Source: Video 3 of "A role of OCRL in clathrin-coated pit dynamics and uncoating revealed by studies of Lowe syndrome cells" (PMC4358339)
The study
OCRL is an enzyme (inositol 5-phosphatase) that removes a phosphate from the membrane lipid PI(4,5)P2; its gene is mutated in Lowe syndrome. The authors use skin fibroblasts from a control subject and from a Lowe syndrome patient, whose cells lack OCRL, to test what OCRL does in clathrin-mediated endocytosis.

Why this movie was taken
It is one of a set comparing control cells, patient cells given normal OCRL, and patient cells given catalytically inactive OCRL. This is the last case: a live patient fibroblast co-transfected with RFP-tagged clathrin light chain (CLC-RFP, marks clathrin coats) and GFP-OCRL D523G (inactive mutant), imaged by spinning disk confocal microscopy. Left panel, clathrin, grey; middle, OCRL D523G, grey; right, merge, clathrin red and OCRL green. White circles appear in the merge; the text does not explain them. The printed clock, read as min:s, runs from 00:00 to 05:16 over 80 frames, so about 4 s apart. A scale bar is drawn; its length is not stated for the movie.

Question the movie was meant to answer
How do clathrin spots and inactive OCRL spots behave over time in a patient cell, and how are the two signals related in place and time?

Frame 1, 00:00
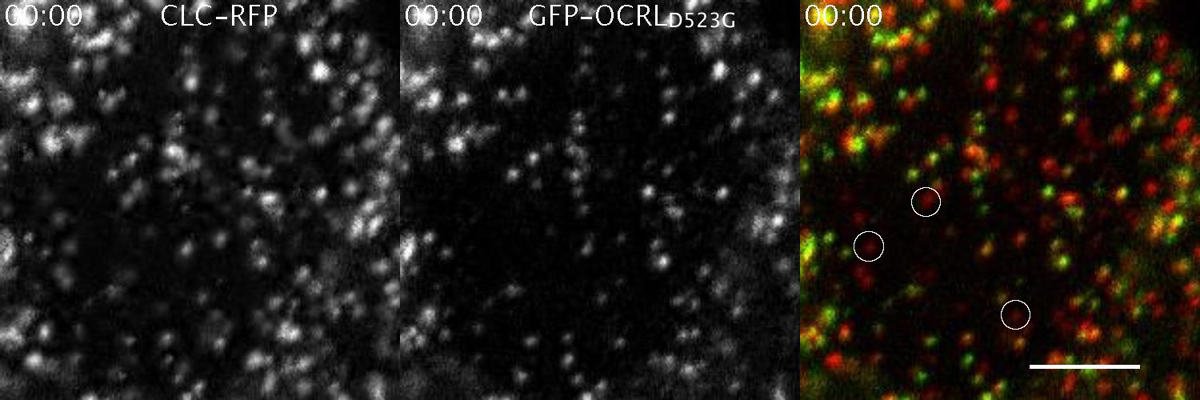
This patient fibroblast has no OCRL of its own, so its only OCRL is the introduced D523G protein, which cannot remove the 5-phosphate from PI(4,5)P2. In other cells, AP2 and clathrin assemble on PI(4,5)P2-rich plasma membrane and bend it into a pit, and dynamin cuts the vesicle free. Auxilin and Hsc70 then strip the clathrin, while 5-phosphatases (OCRL, synaptojanin, SHIP2) remove the PI(4,5)P2 that holds the adaptors and their partners. OCRL binds clathrin heavy chain, AP2 and Rab5, and joins pits at a late stage (PMC4278560). The experiment can therefore ask whether inactive OCRL still finds coats, when it arrives, and whether those coats then disassemble.

At the start, the cell carries many clathrin structures of very uneven brightness, probably a mixture of growing pits, finished coats and clathrin on internal membranes. D523G is already concentrated in discrete spots, so its recruitment does not need catalysis. Many of its spots overlap or adjoin clathrin, although overlap looks greater than it is because OCRL detail carries into the clathrin panel of this file. Other clathrin spots clearly lack OCRL, including the dim ones circled, which may be young pits. One frame cannot show order of arrival or lifetime.

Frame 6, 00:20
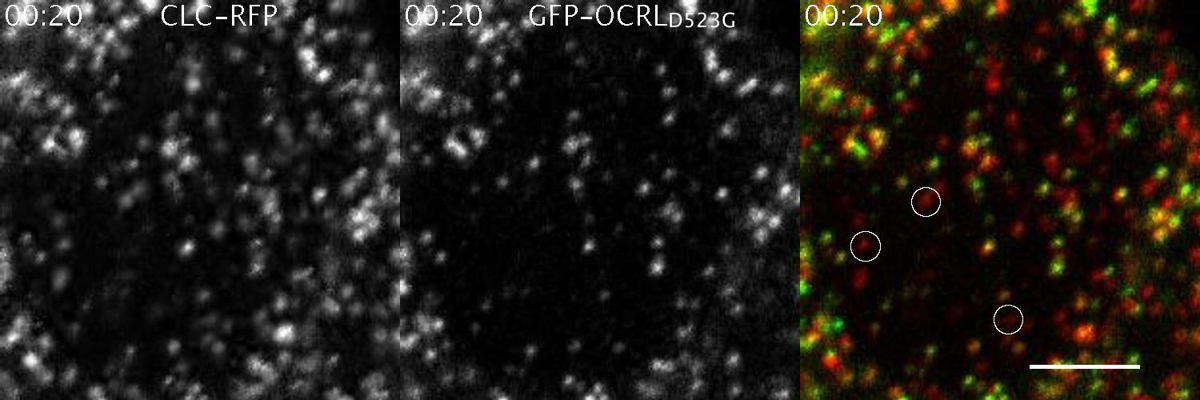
The circled clathrin coats show little net assembly or disassembly over 20 s, which is unsurprising because a typical pit in other cells takes roughly 30 to 100 s to form and uncoat. All three sites keep dim clathrin, and two of the circles shift slightly to follow it, so these are tracked coats rather than noise. The lowest sits within a small group of faint clathrin patches, so its identity is less secure. None holds D523G: a faint D523G spot beside the uppermost coat at 00:04-00:16 is offset and gone by 00:20, probably a passing neighbour. Clathrin can therefore sit at these sites for at least 20 s before any lasting OCRL arrives, which fits early pits but does not prove it.

Many brighter structures carrying D523G behave differently. In the crowded parts of the cell away from the circled coats, clustered spots rearrange into arcs or short chains within seconds, probably on endosomes, where OCRL can bind Rab5, although newly released coated vesicles are also possible. Several double-labelled spots hardly move, so overlap alone does not identify a plasma membrane pit.

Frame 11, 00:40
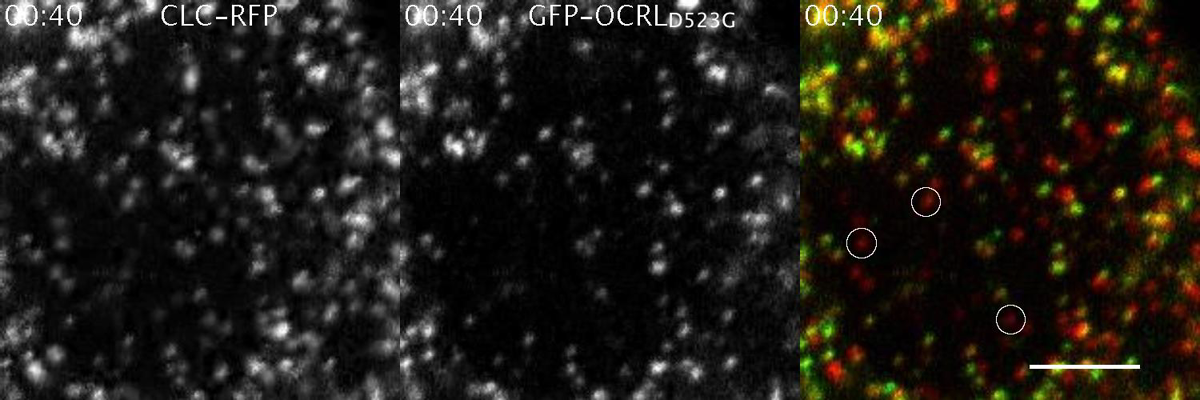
The circled clathrin coats are still in a clathrin-only phase. All three last the whole 20 s, drifting only slightly, and none gains a distinct D523G signal, so clathrin has now been at these sites for about 40 s without lasting OCRL. The uppermost neither gains nor loses clathrin, so it is not visibly growing, while the lowest brightens for one frame around 00:32 and falls back. Their persistence supports the idea that OCRL joins late, but its arrival has not yet been seen.

Several compact spots carrying both proteins also stay in place, so D523G is not confined to a brief burst there. These could be coats stalled by unremoved PI(4,5)P2 or simply stable endosomes. Toward the cell's dark outer margin, D523G spots stretch into a longer arc by about 00:32-00:36, then partly regroup by 00:40. Elsewhere, a loose column of D523G spots draws together into a compact cluster. Both again suggest remodelling endosomal membranes or moving vesicles rather than single fixed pits.

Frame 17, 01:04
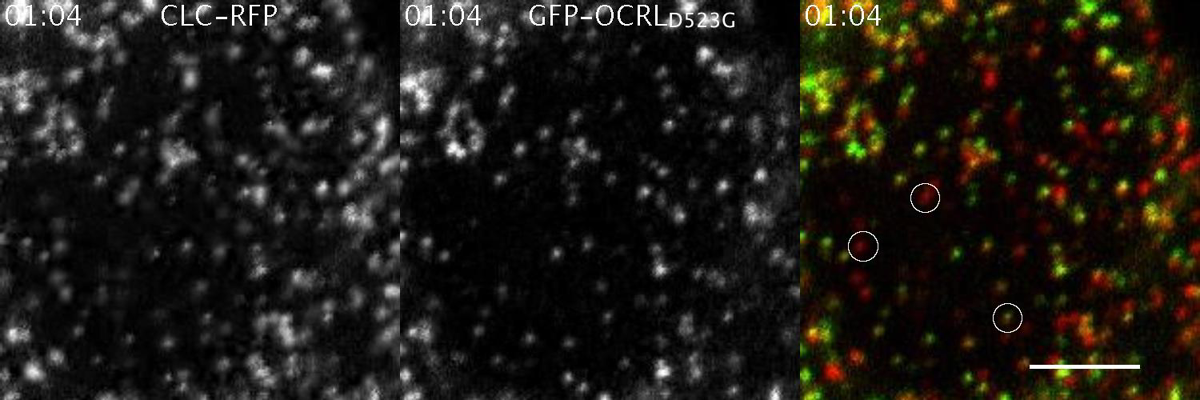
The lowest circled coat now recruits inactive OCRL. It was clathrin-only at 00:48, a faint D523G signal appears from about 00:52, and by 01:04 both proteins clearly share the spot. Clathrin had therefore been there for roughly 50 s before OCRL became detectable, so at this coat the order is clathrin first, OCRL later, with no need for phosphatase activity. D523G is probably brought in by its binding to clathrin, AP2 or Rab5 as the pit matures or is cut free. Clathrin has not left in the 12 s or so since, but that is too short to call uncoating delayed. The other two circled coats remain clathrin-only, so each site runs on its own schedule.

Near the upper left edge, a cluster carrying D523G opens by about 00:52 into a ring studded with spots, with clathrin around it too. This fits a large endosome with both proteins in patches on its rim, although a ring of clustered vesicles is possible.

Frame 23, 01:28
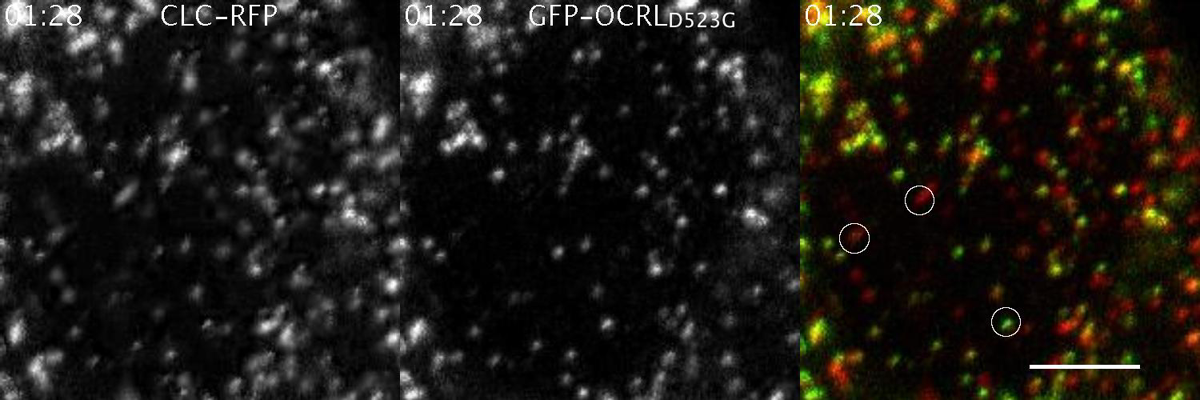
The lowest circled coat goes on accumulating inactive OCRL without visible uncoating. D523G roughly doubles there between 01:04 and 01:28, and the clathrin signal does not fall. Part of that clathrin may be OCRL signal carried into the clathrin panel, so the coat's persistence about 36 s after OCRL arrived is probable rather than secure. In other cells, clathrin usually goes soon after OCRL's late arrival, so unremoved PI(4,5)P2 may be holding adaptors and coat together, but one site cannot establish that. The other two circled coats still lack clear D523G after nearly 90 s. The uppermost remains elongated and no brighter than at the start, so it is probably two neighbouring coats rather than one growing.

The OCRL-bearing ring breaks into about three patches by 01:16, which draw together into a compact cluster with clathrin still present. A second double-labelled cluster extends a long, thin tail by 01:24-01:28. Such remodelling fits endosomes, the tail possibly being a tubule, but lined-up vesicles could look the same.

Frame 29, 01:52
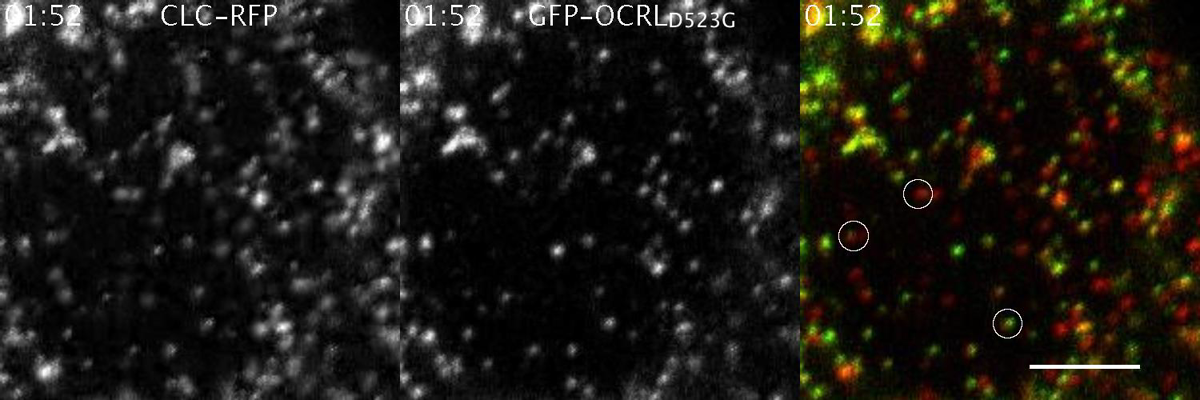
The leftward circled coat begins to recruit inactive OCRL. A faint D523G signal appears at the centre of its clathrin by about 01:36 and stays, weakly, to 01:52, while a brighter D523G spot passing beside the circle remains separate. This second coat repeats the order seen at the lowest one, here after roughly a minute and a half of clathrin alone. The signal is still faint, so continued growth would be needed to confirm it. The uppermost coat stays clathrin-only, and its elongated signal now resolves into two neighbouring clathrin spots.

The lowest coat keeps inactive OCRL and some clathrin about 60 s after D523G first appeared. OCRL therefore stays there rather than visiting as a brief burst, as it would if the coat or vesicle stalled while PI(4,5)P2 remained.

The former ring's patches draw into a nearly continuous bar by about 01:36, then a bent arc by 01:44, with D523G and clathrin together. The second cluster's tail becomes beaded and indistinct, and a tapered extension, stronger in clathrin, is clear by 01:48. Both fit endosomes changing shape, although clustered vesicles remain possible.

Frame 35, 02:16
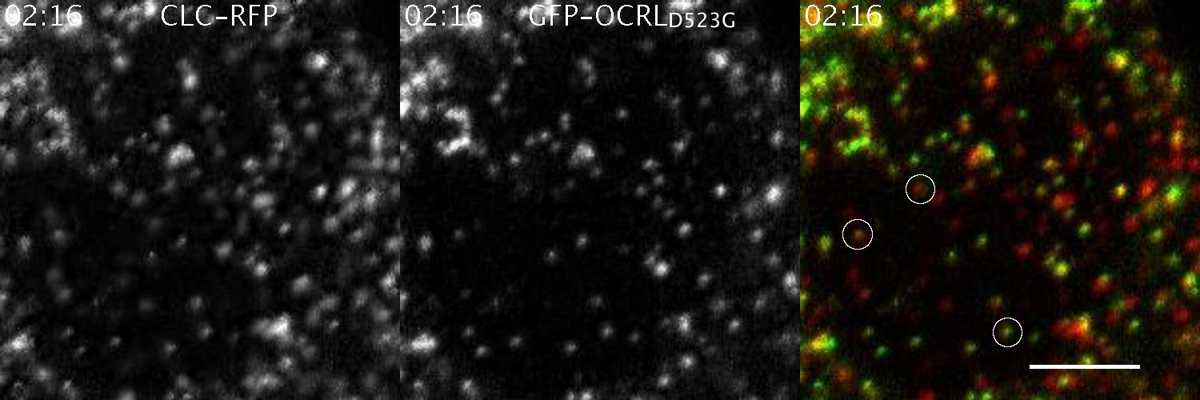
The leftward circled coat continues to recruit inactive OCRL. D523G climbs there from a trace to a clear spot by 02:16, centred on clathrin that does not fall, so this is lasting recruitment rather than flicker. Clathrin came first at this coat too. The lowest coat still keeps OCRL about 84 s after it arrived, with clathrin at more even strength because D523G has weakened. The uppermost keeps its clathrin without a distinct D523G spot. D523G is not trapped everywhere: a D523G-rich spot with little clathrin, lying between the circled sites, fades over the interval, by release or by leaving focus.

The second cluster's tapered extension comes away by about 01:56, leaving a small double-labelled spot where its tip had been and a compact rounded body behind. Scission of an endosomal tubule would fit, though a vesicle moving off along a track could look the same. In the former ring, a neighbouring D523G patch links to the arc from about 02:04, and by 02:12-02:16 they form a C-shaped, incomplete ring with clathrin along it. Joining and reshaping of endosomes would fit, though docked vesicles could too.

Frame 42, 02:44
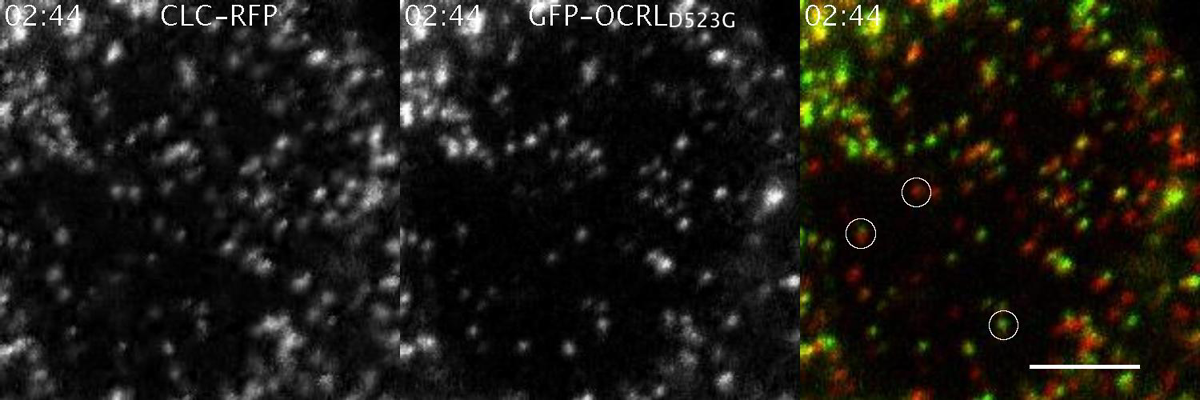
The leftward circled coat goes on gaining inactive OCRL without losing its clathrin. D523G is present in every frame from 02:16 to 02:44 and rises by about half, and the two proteins stay together apart from a small offset at 02:44, probably movement between exposures. OCRL therefore builds up here over about a minute, much more slowly than at the lowest coat, so recruitment speed varies between sites. The uppermost coat remains mainly clathrin.

At the lowest coat, both signals peak around 02:36, then weaken by 02:44, when D523G outweighs clathrin. This could be a first loss of clathrin nearly two minutes after OCRL arrived, but the balance here has swung before, so uncoating is not shown.

The C-shaped structure holds until about 02:24, then breaks into separate D523G patches, with clathrin still nearby. The compact second cluster likewise loosens into several double-labelled spots by 02:44. Endosome fission would fit, as would dispersal of vesicles that had only been clustered.

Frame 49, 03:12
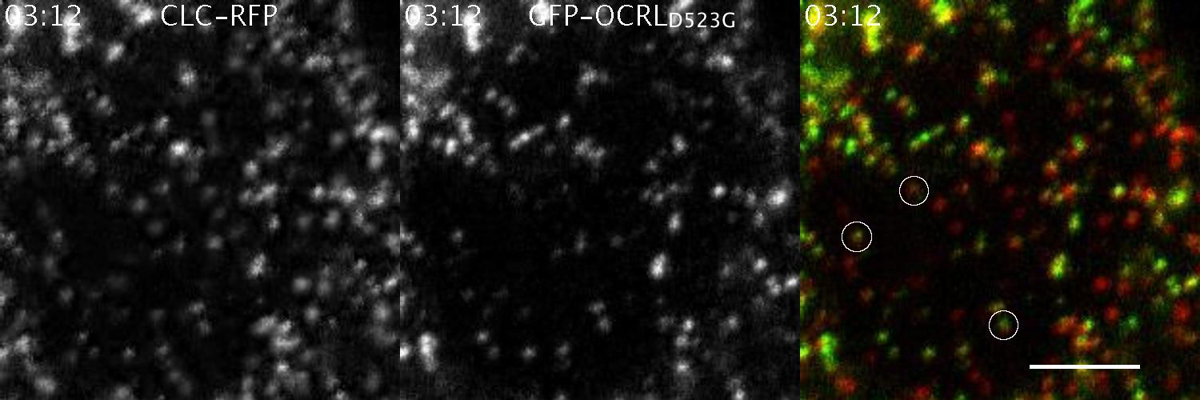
Inactive OCRL reaches a plateau on the leftward circled coat. D523G there stops rising by about 03:00, and the two proteins drift together to 03:12, so they share one structure rather than a chance overlap. Clathrin stays with it more than a minute and a half after OCRL was first detectable. The lowest coat still keeps some clathrin about 140 s after OCRL arrived. D523G dominates there until about 03:08, then both signals weaken, so completed uncoating is not shown. The uppermost coat dims without a distinct D523G signal.

Among the remnants of the C-shaped structure, D523G patches rejoin by 02:56 as a smooth hooked band, then break up again. The 02:44 suggestion of endosome fission now looks doubtful: the patches may have lain on one continuous membrane, probably an endosome rim or tubule. Nearby, a row of D523G-rich spots with weak clathrin closes into a short bar by 03:08, either a tubule or aligned vesicles.

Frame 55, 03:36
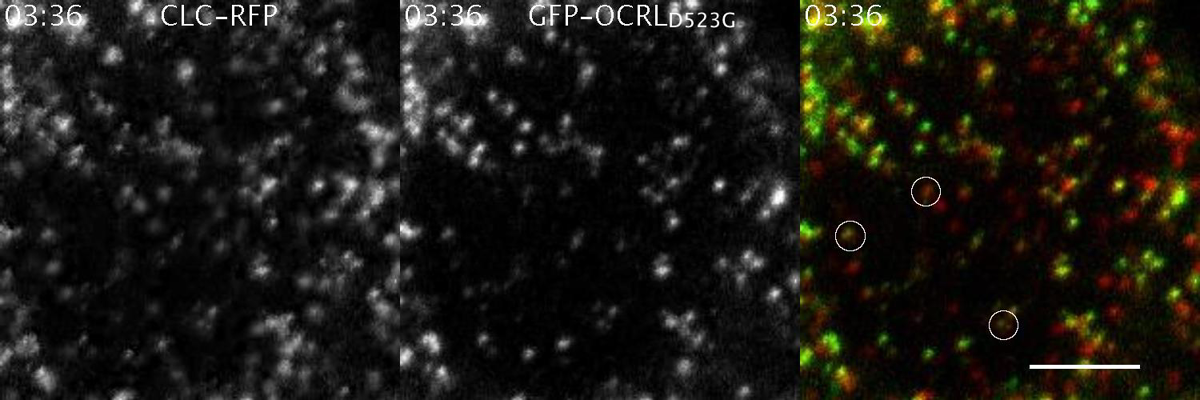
Inactive OCRL stays on the two circled coats that recruited it, and neither is seen to uncoat. At the lowest, some clathrin signal persists about 164 s after D523G first appeared. The earlier D523G dominance there has given way to a more even, dim mixture, so the apparent tip toward uncoating at 02:44 has not led to coat loss. The leftward coat keeps both proteins about two minutes after OCRL became detectable. Both sites fit coats retained by unremoved PI(4,5)P2, though the movie does not report the lipid. The uppermost keeps its clathrin while shifting position, with no distinct D523G spot.

Where the hooked band had been, D523G patches form a loop by about 03:24-03:28, then separate into spots by 03:36, probably a remodelling endosome rim or shifting vesicles. The short D523G bar shrinks to a pair of spots by about 03:20 and is fully separate by 03:36, favouring aligned vesicles over a stable tubule. Similarly slanted spots in both channels around 03:28 suggest some elongation is motion during exposure.

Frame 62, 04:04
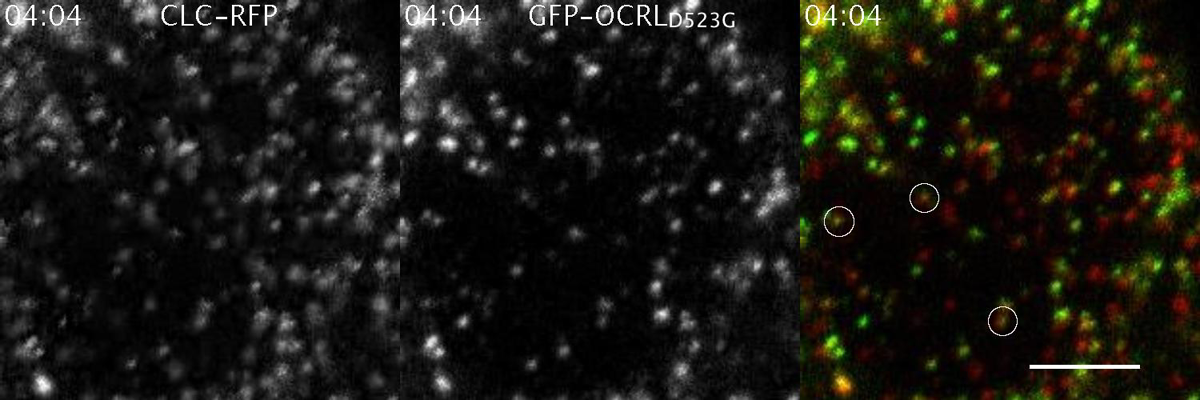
The uppermost circled coat now begins to recruit inactive OCRL. D523G rises above its earlier trace from about 03:40 and, although it flickers, lies exactly on the clathrin through to 04:04. This would be the third coat to show clathrin first, here after more than three and a half minutes, so the wait before OCRL differs greatly between sites. The other two keep both proteins: the lowest about 190 s after D523G first appeared, the leftward about two and a half minutes after, even as it drifts away from the uppermost coat. Their shared path argues for one structure rather than a chance overlap. Unremoved PI(4,5)P2 could be retaining adaptors and clathrin, but slow drift alone does not tell a stalled pit from a released, still-coated vesicle.

Toward the cell's outer margin, a D523G-rich body opens into a small loop at 03:40, closes within seconds, and stretches into a band by 04:04, with clathrin alongside. An endosome changing shape is likely, though clustered vesicles remain possible.

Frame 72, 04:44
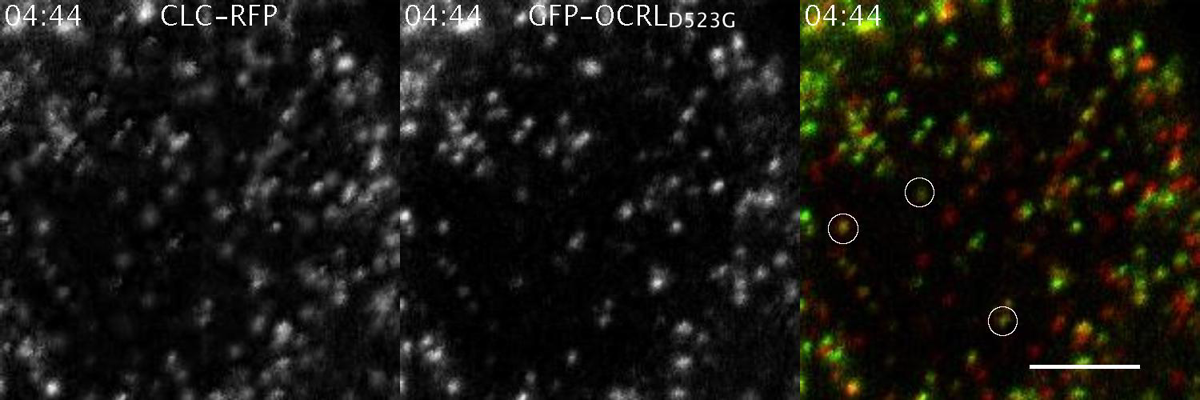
Recruitment of inactive OCRL to the uppermost circled coat becomes steady. D523G dips once at 04:20, then holds from 04:24 to 04:44 while clathrin dims, so about a minute after it was first detectable OCRL is nearly as strong there as clathrin. All three tracked sites are therefore clathrin-first. The dimming could be partial loss of this coat, but general fading of clathrin over the movie contributes, and its final loss is not shown. The other two are still not seen to uncoat: the leftward brightens in both proteins more than three minutes after D523G arrived, and the lowest keeps a dim mixture after about 230 s. Coats held by unremoved PI(4,5)P2 remain a likely explanation.

True alignment of membranes appears in a strip near the outer margin from about 04:24. D523G forms a short band by 04:32 and a beaded chain by 04:36, with a clathrin line alongside until 04:44. This could be an endosomal tubule with patches of both proteins, or vesicles queued along a cytoskeletal track; the beads slightly favour vesicles. The outer band rounds up by 04:16, then loosens into patches.

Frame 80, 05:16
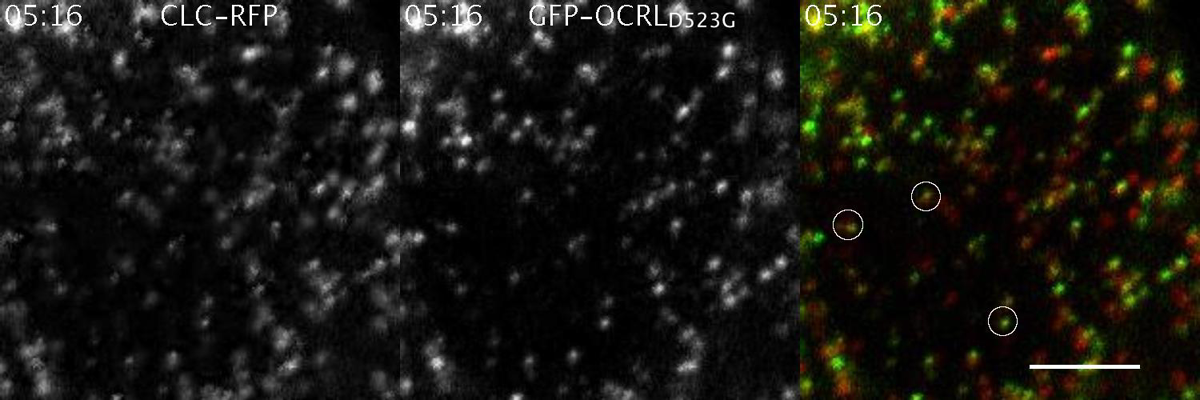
Inactive OCRL stays on all three tracked coats to the end of the movie, and none is seen to uncoat. D523G keeps rising on the uppermost, about 96 s after it was first detectable. Clathrin recovers slightly there but stays below its starting level, so some loss of that coat is possible. The leftward coat is brightest around 04:56, then dims and spreads, with clathrin and D523G slightly offset by 05:16. This could be partial disassembly, two neighbouring vesicles or motion between exposures. The lowest is again D523G-rich, about 264 s after OCRL arrived.

All three sites support clathrin first, OCRL later, with recruitment independent of catalysis. OCRL's long stay is the firmer finding, because some clathrin signal at OCRL-bright sites is carried over from the OCRL channel. Both fit unremoved PI(4,5)P2 retaining adaptors and coat, which this movie alone cannot prove.

Near the outer margin, the double-labelled line breaks down. By about 04:56 one bead dominates as a short D523G-rich rod while its neighbours fade, more like vesicles dispersing than a stable tubule.

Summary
In other cells, clathrin and adaptors build pits on PI(4,5)P2-rich plasma membrane, OCRL arrives late, and PI(4,5)P2 removal helps the coat disassemble. In this patient cell the only OCRL is the D523G mutant, which can be recruited but cannot remove the phosphate.

All three circled coats began with clathrin and no lasting D523G. The lowest recruited D523G at about 00:52, abruptly; the leftward gradually from about 01:36, clearly by 02:16; the uppermost faintly from about 03:40, steadily after 04:24. D523G stayed at each until the movie ended, giving overlaps of roughly 264, 220 and 96 s, and none was seen to uncoat. A likely explanation is that unremoved PI(4,5)P2 retains adaptors and clathrin, although the movie does not show the lipid, and other 5-phosphatases at pits, synaptojanin and SHIP2, could remove some of it (PMC4278560).

Larger double-labelled structures kept remodelling. One formed a ring by 01:04, an open C by 02:16, a hooked band at 02:56 and separate spots by 03:36. Another extended a tail that came away by about 01:56. These are probably endosomes, though clustered vesicles remain possible.

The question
The movie answers the question partly. Inactive OCRL reaches clathrin coats, and at the tracked sites clathrin comes first: compare the lowest coat at 00:00 and 01:04, the leftward at 00:40 and 02:16, and the uppermost at 02:44 and 05:16. OCRL then stays for minutes. In the companion movies of a wild-type fibroblast and a patient fibroblast given normal OCRL, eight circled sites also show clathrin first, but OCRL stays only about 20–65 s and both signals then vanish. Because the rescued cell differs mainly in having active OCRL, this comparison supports loss of catalysis as the reason for the long stay. Across all spots, about a third of D523G tracks last at least 60 s, against about one in seven for normal OCRL, in one cell each. Clathrin's persistence is less secure than OCRL's: in this file OCRL detail carries into the clathrin panel, so overlap is overstated, especially at the lowest site. The circled sites were probably chosen for display and cannot give the population's behaviour.

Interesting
First, clathrin alone lasted at least 50 s, 1.5 min and 3.7 min before OCRL appeared. Coats may therefore be delayed before OCRL's step, perhaps because adaptors or fission factors are trapped elsewhere. Confidence is moderate for the variation, low for the cause. Tracking many coats with AP2 and dynamin, in control and rescued cells, would test it.

Second, coats carrying both proteins drift together, notably the leftward one. They could be released vesicles that remain coated, or stalled pits carried by the membrane. The study's actin movies report D523G on vesicles at the tips of actin comets in patient cells, so actin could move some of the faster spots, but actin is not labelled here. Confidence is low. TIRF with dynamin, a surface-accessibility assay and an actin probe would separate these.

Third, D523G marks rings, arcs and tails that reshape within seconds, apparently with clathrin. Inactive OCRL may sit on endosomes and alter their remodelling. Confidence is moderate that these are endosomes, low that the mutant changes them. Rab5 or APPL1 markers, super-resolution imaging and cells with normal OCRL would test this.

